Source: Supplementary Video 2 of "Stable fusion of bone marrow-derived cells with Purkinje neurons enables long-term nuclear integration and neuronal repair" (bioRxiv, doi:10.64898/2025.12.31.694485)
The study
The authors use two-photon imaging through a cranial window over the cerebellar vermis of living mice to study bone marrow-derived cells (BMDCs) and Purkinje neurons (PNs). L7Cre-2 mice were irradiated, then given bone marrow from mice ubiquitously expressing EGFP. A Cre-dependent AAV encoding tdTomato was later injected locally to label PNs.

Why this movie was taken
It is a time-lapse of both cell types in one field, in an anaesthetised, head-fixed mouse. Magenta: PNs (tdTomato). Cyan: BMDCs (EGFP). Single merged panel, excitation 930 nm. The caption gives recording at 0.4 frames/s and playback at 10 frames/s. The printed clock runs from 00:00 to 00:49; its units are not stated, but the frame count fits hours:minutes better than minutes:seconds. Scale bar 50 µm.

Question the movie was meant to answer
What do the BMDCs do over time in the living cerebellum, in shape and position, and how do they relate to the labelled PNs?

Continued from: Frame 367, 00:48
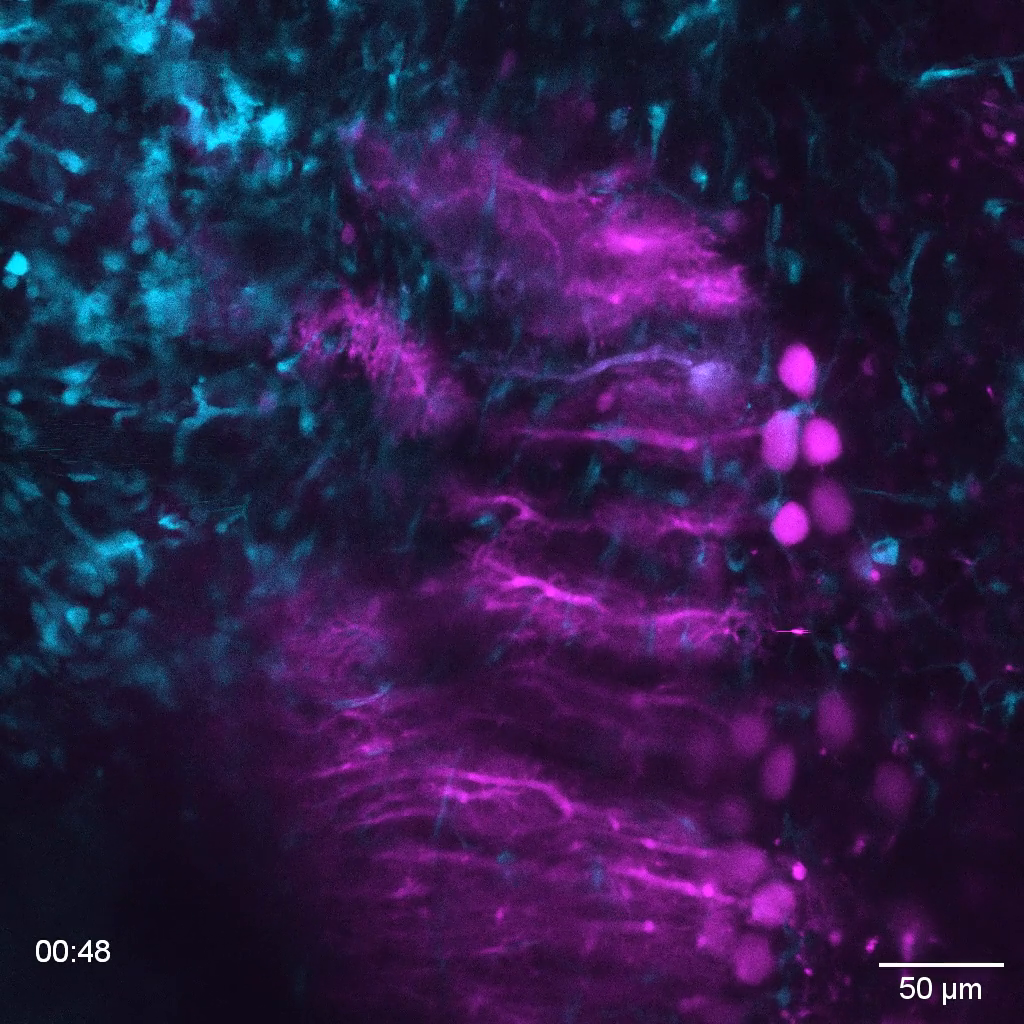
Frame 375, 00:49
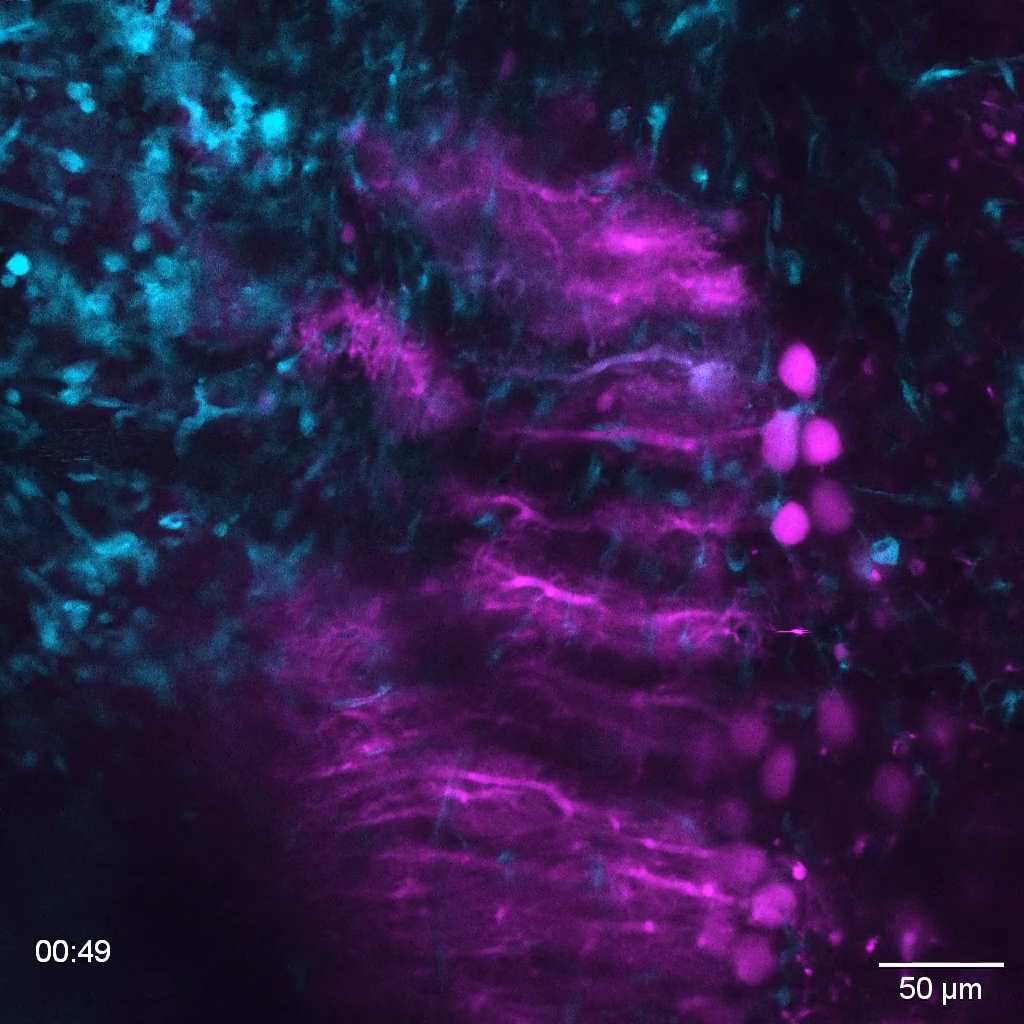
The donor-derived cells keep reshaping with almost no travel in this short last interval. The very bright cell at the outer edge of the crowded zone rounds up again while a small body beneath it becomes distinguishable, either a neighbour or a retracting part. Higher in the zone, an oblong BMDC gives way to two small round bodies. Contraction, overlapping cells or a depth shift could each explain this, and division is not shown.

Lower in that zone, an angular BMDC ends as a loop around a dark centre, resembling the ring-shaped BMDC behind the soma row, whose own ring is unchanged here. Those centres could be nuclei, vacuoles, enclosed material or a gap the cell wraps around, but uptake cannot be claimed.

The BMDC outside the dendritic tip pauses with its tail still pointing back to the dendrite, and the Y-shaped cell holds its place. The EGFP web in the gap between the upper somata is still there, without a compact cell inside the cleft below it. The double-labelled arbor and Purkinje somata are unchanged, so the recording ends with local BMDC activity but no visible neuronal response.

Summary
Purkinje neurons carry the cerebellar cortex's output, so their dendrites and somata form a stable scaffold. Marrow-derived cells, probably macrophages, microglia-like cells and other leukocytes, move around and through it. They crowd the zone beyond the dendrites, where rounded cells extend, contract and crawl: one covers about 34 µm from 00:03 to 00:15, another about 30 µm from 00:16 to 00:26, near 3 µm/min if the clock is hours:minutes. From about 00:26 most cells there reshape in place. Sparser, slimmer BMDCs also travel among the neurons. One squeezes out between upper Purkinje somata (00:00–00:07). Another strip of EGFP passes down the top soma, caps the middle one (00:23–00:28), and a body later threads the cleft between two somata (00:38–00:45). Two bodies move from or along the double-labelled arbor, and one migrates about 22 µm out of a dendritic tip after 00:29. Purkinje somata and main dendrites keep their shape; sideways drift totals only about 1 µm.

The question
The movie answers this well for shape and position, and partly for the relation to neurons. BMDCs remodel and some crawl at roughly 1–5 µm/min, in the crowded zone and also in the molecular and Purkinje layers, while others stay anchored, such as the Y-shaped cell and the ring-like BMDC. Several pass tightly along somata and dendrites and then leave, so the relation looks like transient patrolling; true contact is unproven in one plane. Cerebellar microglia in other mice likewise move their somata and can wrap Purkinje cells [PMC10198441]. No lasting accumulation, injury or fusion event is seen. Speeds depend on the clock: the file holds 125 different images, and hours:minutes gives one per 24 s. The caption's 0.4 frames/s would make the recording about 5 minutes and speeds over nine times higher, fast for macrophages.

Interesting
First, the double-labelled arbor and its soma-sized base are present from 00:00 to 00:49. Their EGFP rises with tdTomato about two to three times as steeply as in other Purkinje cells, which argues against bleed-through, and it persists after visiting BMDCs leave. An already fused neuron is plausible (moderate confidence; fusion is known from other work, PMC5954067). Z-stacks, nuclear counts and sex-mismatched marrow with Y-chromosome probes would test it. The EGFP on an upper-cluster soma differs: it stays mainly at margins beside BMDCs and waxes and wanes, so overlap explains it better than fusion.

Second, EGFP seems to pass around one upper soma, over its pole, under its lower end and up the cleft, between about 00:23 and 00:45. This may be one BMDC circling a neuron, or several in turn (low confidence for one cell). Volumetric imaging with sparse labelling would tell, and electron microscopy could show contact.

Third, slim BMDCs glide along straight paths among dendrites, and behind the somata a bright body shuttles 20–30 µm back and forth. Vessels or fibres may guide them (moderate for the pattern, low for the cause). Vessel labelling and markers (CD206, P2RY12, CD3) would test it.

